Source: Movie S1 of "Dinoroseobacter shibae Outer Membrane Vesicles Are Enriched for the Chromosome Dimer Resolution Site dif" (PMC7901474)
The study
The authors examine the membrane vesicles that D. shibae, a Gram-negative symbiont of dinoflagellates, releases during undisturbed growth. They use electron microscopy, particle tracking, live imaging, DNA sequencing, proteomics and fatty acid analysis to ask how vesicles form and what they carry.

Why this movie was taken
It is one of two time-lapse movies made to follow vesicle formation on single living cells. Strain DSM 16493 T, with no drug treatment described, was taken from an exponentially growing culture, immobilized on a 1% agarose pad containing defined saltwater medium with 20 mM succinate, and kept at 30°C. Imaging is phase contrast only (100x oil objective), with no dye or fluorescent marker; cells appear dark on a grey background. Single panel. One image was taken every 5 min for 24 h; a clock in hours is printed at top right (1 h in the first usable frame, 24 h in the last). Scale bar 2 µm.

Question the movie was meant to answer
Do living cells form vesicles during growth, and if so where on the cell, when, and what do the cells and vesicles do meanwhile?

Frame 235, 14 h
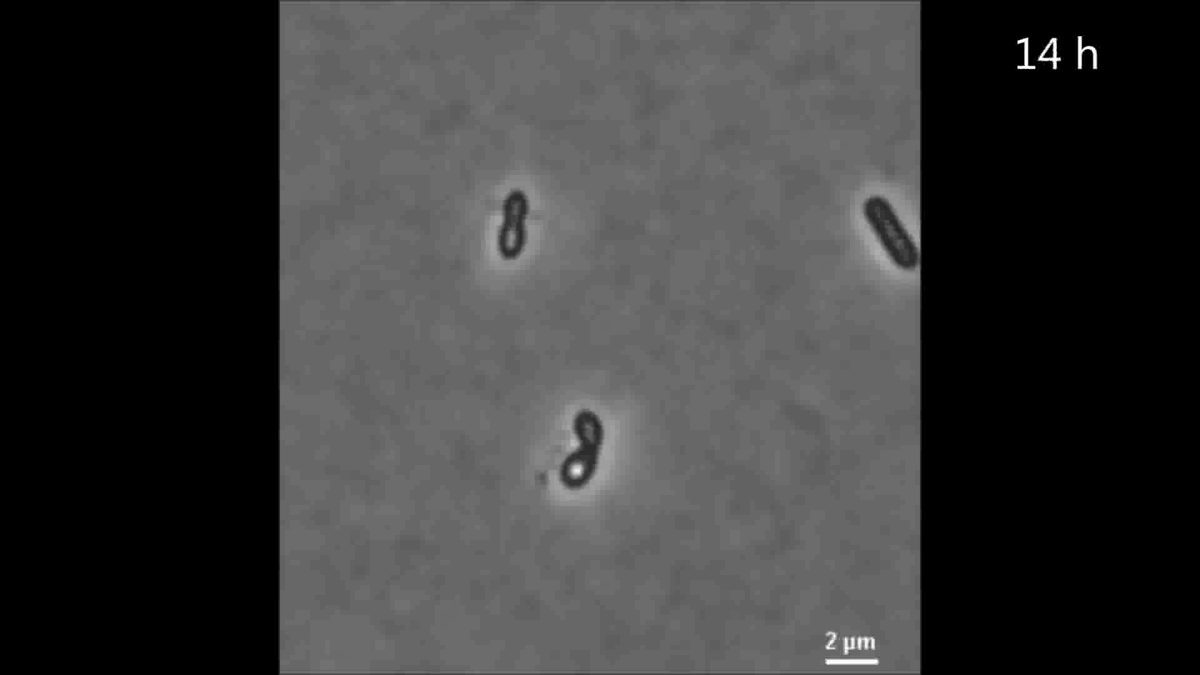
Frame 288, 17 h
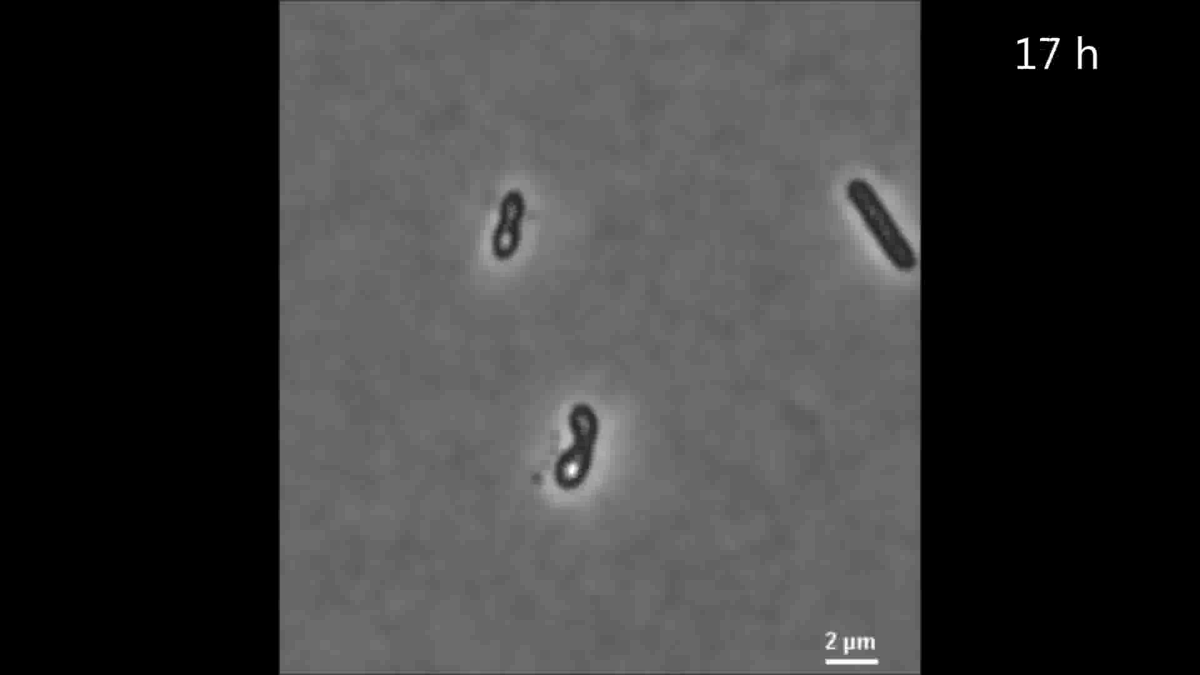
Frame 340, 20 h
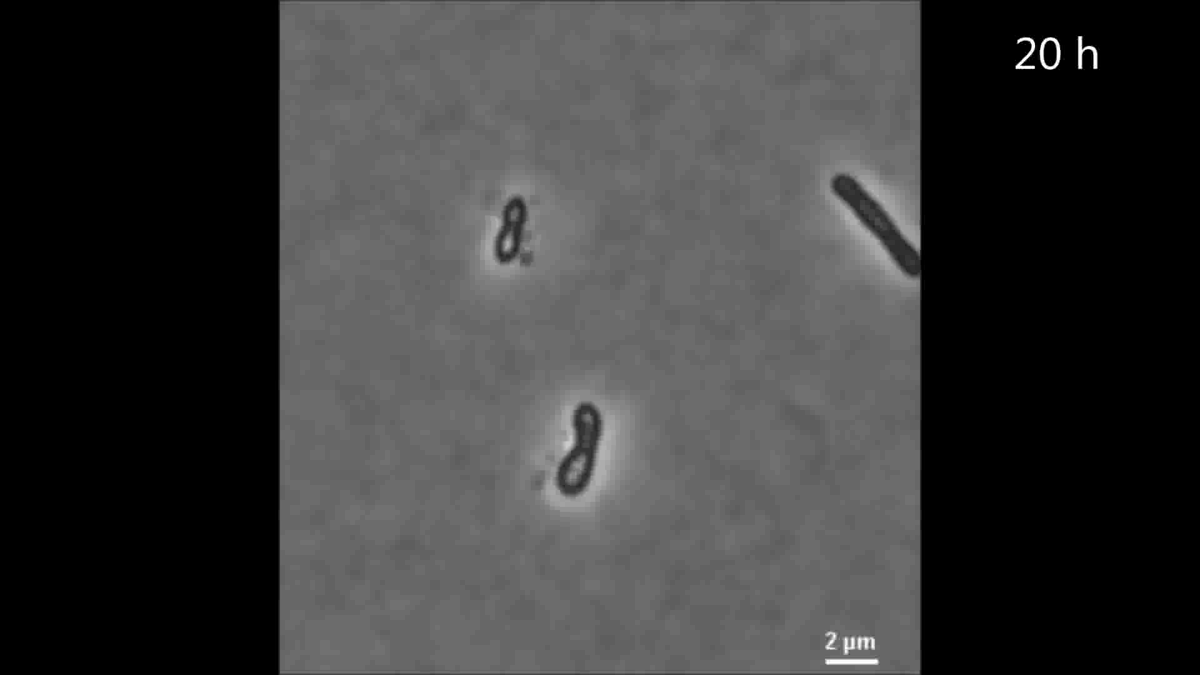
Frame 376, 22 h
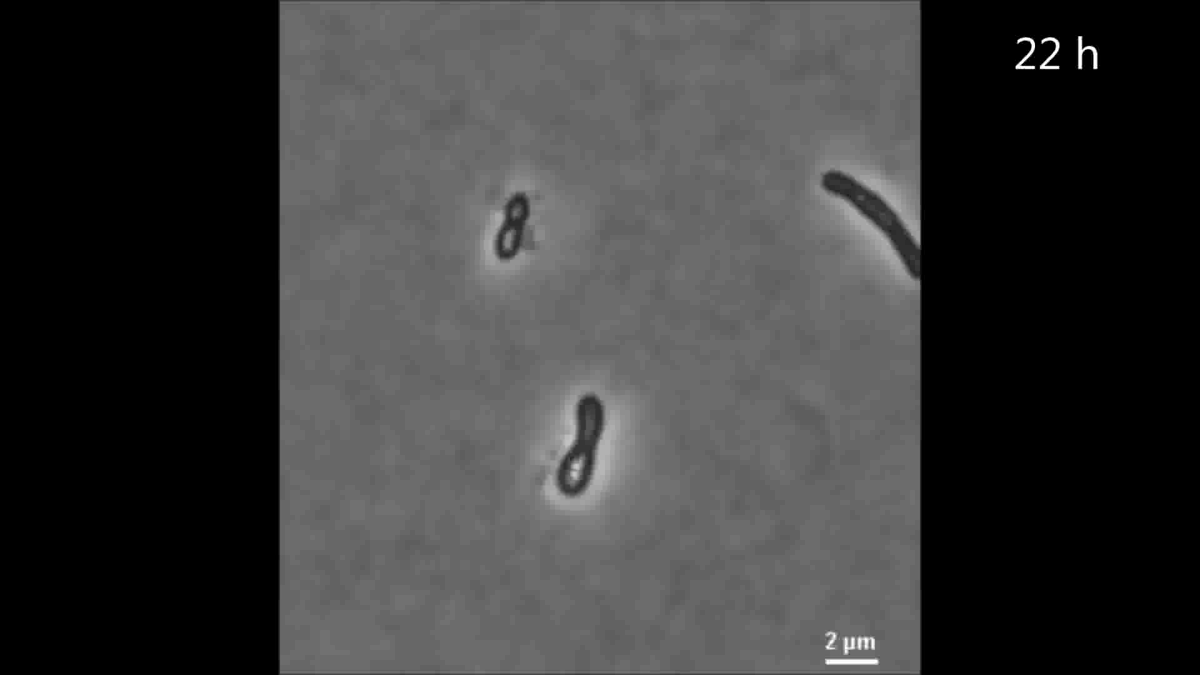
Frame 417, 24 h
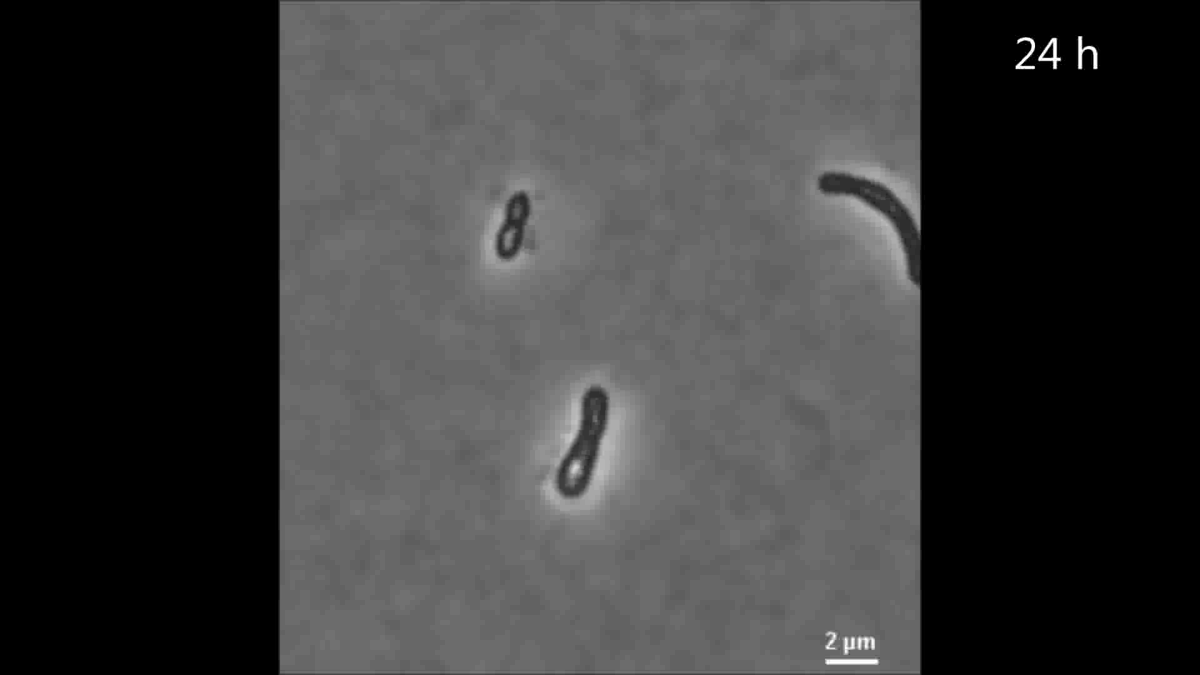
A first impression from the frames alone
Sudden expulsion of a dark body coincides with loss of cell area, without explosive lysis. Seen: within one imaging step at about 19 h a dark body joined to the flank appears and rounds to about 0.4 µm. The cell shortens from about 2.7 to 2.6 µm, its outlined area drops about 4% at once and 8 to 9% within the hour, and its outline stays dark and closed for the remaining 5 h. Inference: the cell lost volume into the body, which suggests a pressure-driven escape through a local weak point that resealed, possibly including cytoplasm and not outer membrane alone. That would be a route between classical outer-membrane blebbing and explosive lysis. It is one event in one cell, and focus could affect the area estimate.

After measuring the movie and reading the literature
One stalled bacterium shrinks as body appears
In one 5-minute step, one bacterium stuck partway through division lost about 5% of its outlined area (about 9% within 50 minutes) just as a dark body appeared at its side, and its outline stayed closed for five more hours, but what came out, why, and whether the cell lived are untested, and other bodies appeared without such a loss.

What cannot be tested comes first. The movie has no dye, one image per 5 minutes and one such event. It cannot show what left the cell, whether the envelope broke, or whether the cell lived. The test that could be run, whether other bodies also cost their cell area, came out against a general rule: 1 of 7 appearances shows a clear drop.

The single event is real by the available measurements. An already constricted cell had been almost static for hours. Between frames 321 and 322 a dark body appeared on the flank of its lower half, and in that step outlined area fell 4.8%, against 0.8% usual scatter, reaching -9.2% in about 50 minutes. Length and both lobes shrank. Other thresholds agree, the whole neighbour changed +0.5%, and focus and background held. With three-image medians it is the largest drop in 325 images. The sparser keyframe comparison is weaker: 3-4 sd for area and length, about 2 sd for volume.

The explanation is less secure. Local escape of content with deflation fits best, at about even odds. But the estimated loss, 0.09 µm³ at once and 0.17 µm³ later, is larger than a 0.4-0.5 µm sphere can hold, so the body is not simply the missing volume. An ordinary outer-membrane vesicle with coincident relaxation is the main rival, since the paper's thin sections show only single-membrane vesicles. The body did not stay intact in view: only ragged material remains by frame 349.

The cell did not explode. Its outline stayed closed for 5 h with a small area regain. Resealing would do that; so might a deflated dead cell.

Elsewhere, the lower cell makes a sudden body in the last frame, with no time to follow it. Movie S2's vesicle appears with area +1.8% and inflates slowly; a -3.0% dip shortly after, and a -2.8% dip in the lower cell near a faint speck at frame 130, are weak hints only.

The paper reports septal vesicles and apparent growth arrest, but Fig. 1D shows the lower cell and the authors state they have no elongation analysis. The nearest opened work is endolysin-driven extrusion through wall holes in B. subtilis, usually lethal; explosive lysis and outer-inner vesicles at wall defects are also close. What remains new is one measured one-step shrinkage with a persisting outline. Fast imaging with membrane, cytoplasmic and permeability markers in many stalled cells would decide it.

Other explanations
1. Ordinary outer-membrane vesicle with linked or coincident periplasmic/turgor relaxation: about 30%. For: single-membrane vesicles only in Fig. S2A-B; six other bodies without a large loss. Against: large loss in both lobes.
2. Leaky death of a stalled cell: about 12% as a separate cause, and not excluded as the outcome. For: area falls for about an hour and the cell becomes less dark (-36 to -32.5); slow change afterwards. Against: closed outline for 5 h, area 1.88 to 1.94 µm² and darkness back to -35.8.
3. Tilt or small refocus plus a vesicle drifting in: about 6%. For: length shrinks; the paper says vesicles move strongly; a small body also appears at the upper right around 322-324. Against: upper-lobe width also falls (0.90 to 0.86 µm), focus measure and neighbour unchanged.
4. Compression or halo artefact: about 2%. Persists across keyframes and thresholds; a darker surround would enlarge, not shrink, the outline.

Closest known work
Nearest: PMC5589764 (passages opened): B. subtilis endolysin makes wall holes, membrane material extrudes and rounds up, outline persists, most cells die. Differs: Gram-positive, induced, lethal. Left as new: one unlabelled event in an untreated Gram-negative cell with a measured one-step size loss and a persisting outline.
PMC7901474 (source, passages opened): same movie; no size measurement.
PMC8667616 (passages opened): glycine-damaged E. coli wall gives outer-inner vesicles and DNA leakage without lysis; no single-cell size step in the passages read.
PMC4834629 (passages opened): Pseudomonas cells round up and explode; here neither occurs.
PMC4291224, PMC8386018, PMC6147132 (abstracts only): outer-inner vesicles; plasmolysis with vesiculation; minicell disposal.
PMC9111525 (searched for leak/bleb/bulge, no match).

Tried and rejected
Rule that bodies cost cell area: not supported. Three-image area change at appearances confirmed by eye: upper cell 190 -1.1%, 322-324 -6.0%, 333 (flank bump) -0.8%; lower cell 145-153 +0.1 to -1.3%, 192 +2.0%, 429 not measurable over three images (single step -0.5% in a check, -1.3%); S2 74 +1.8%. The detector also flags many weaker changes near the cell edge that I could not confirm as bodies; they are not counted.
Drops without a confirmed body: upper cell 86 -3.3% (constriction), 169 -2.9% (shared with lower cell), 384 -2.9%; lower cell 130-132 -2.8% (a faint speck near the waist, a check, possibly a small repeat).
Rejected artefacts: keyframes, focus and background, thresholds. Raw drops at 361, 409, 411 were hole-filling failures. Drops at 199-202 follow a vesicle already present at 193. The body-depth track in a check locked on the cell edge; its depth/area columns were discarded. A check's crop missed the cell.

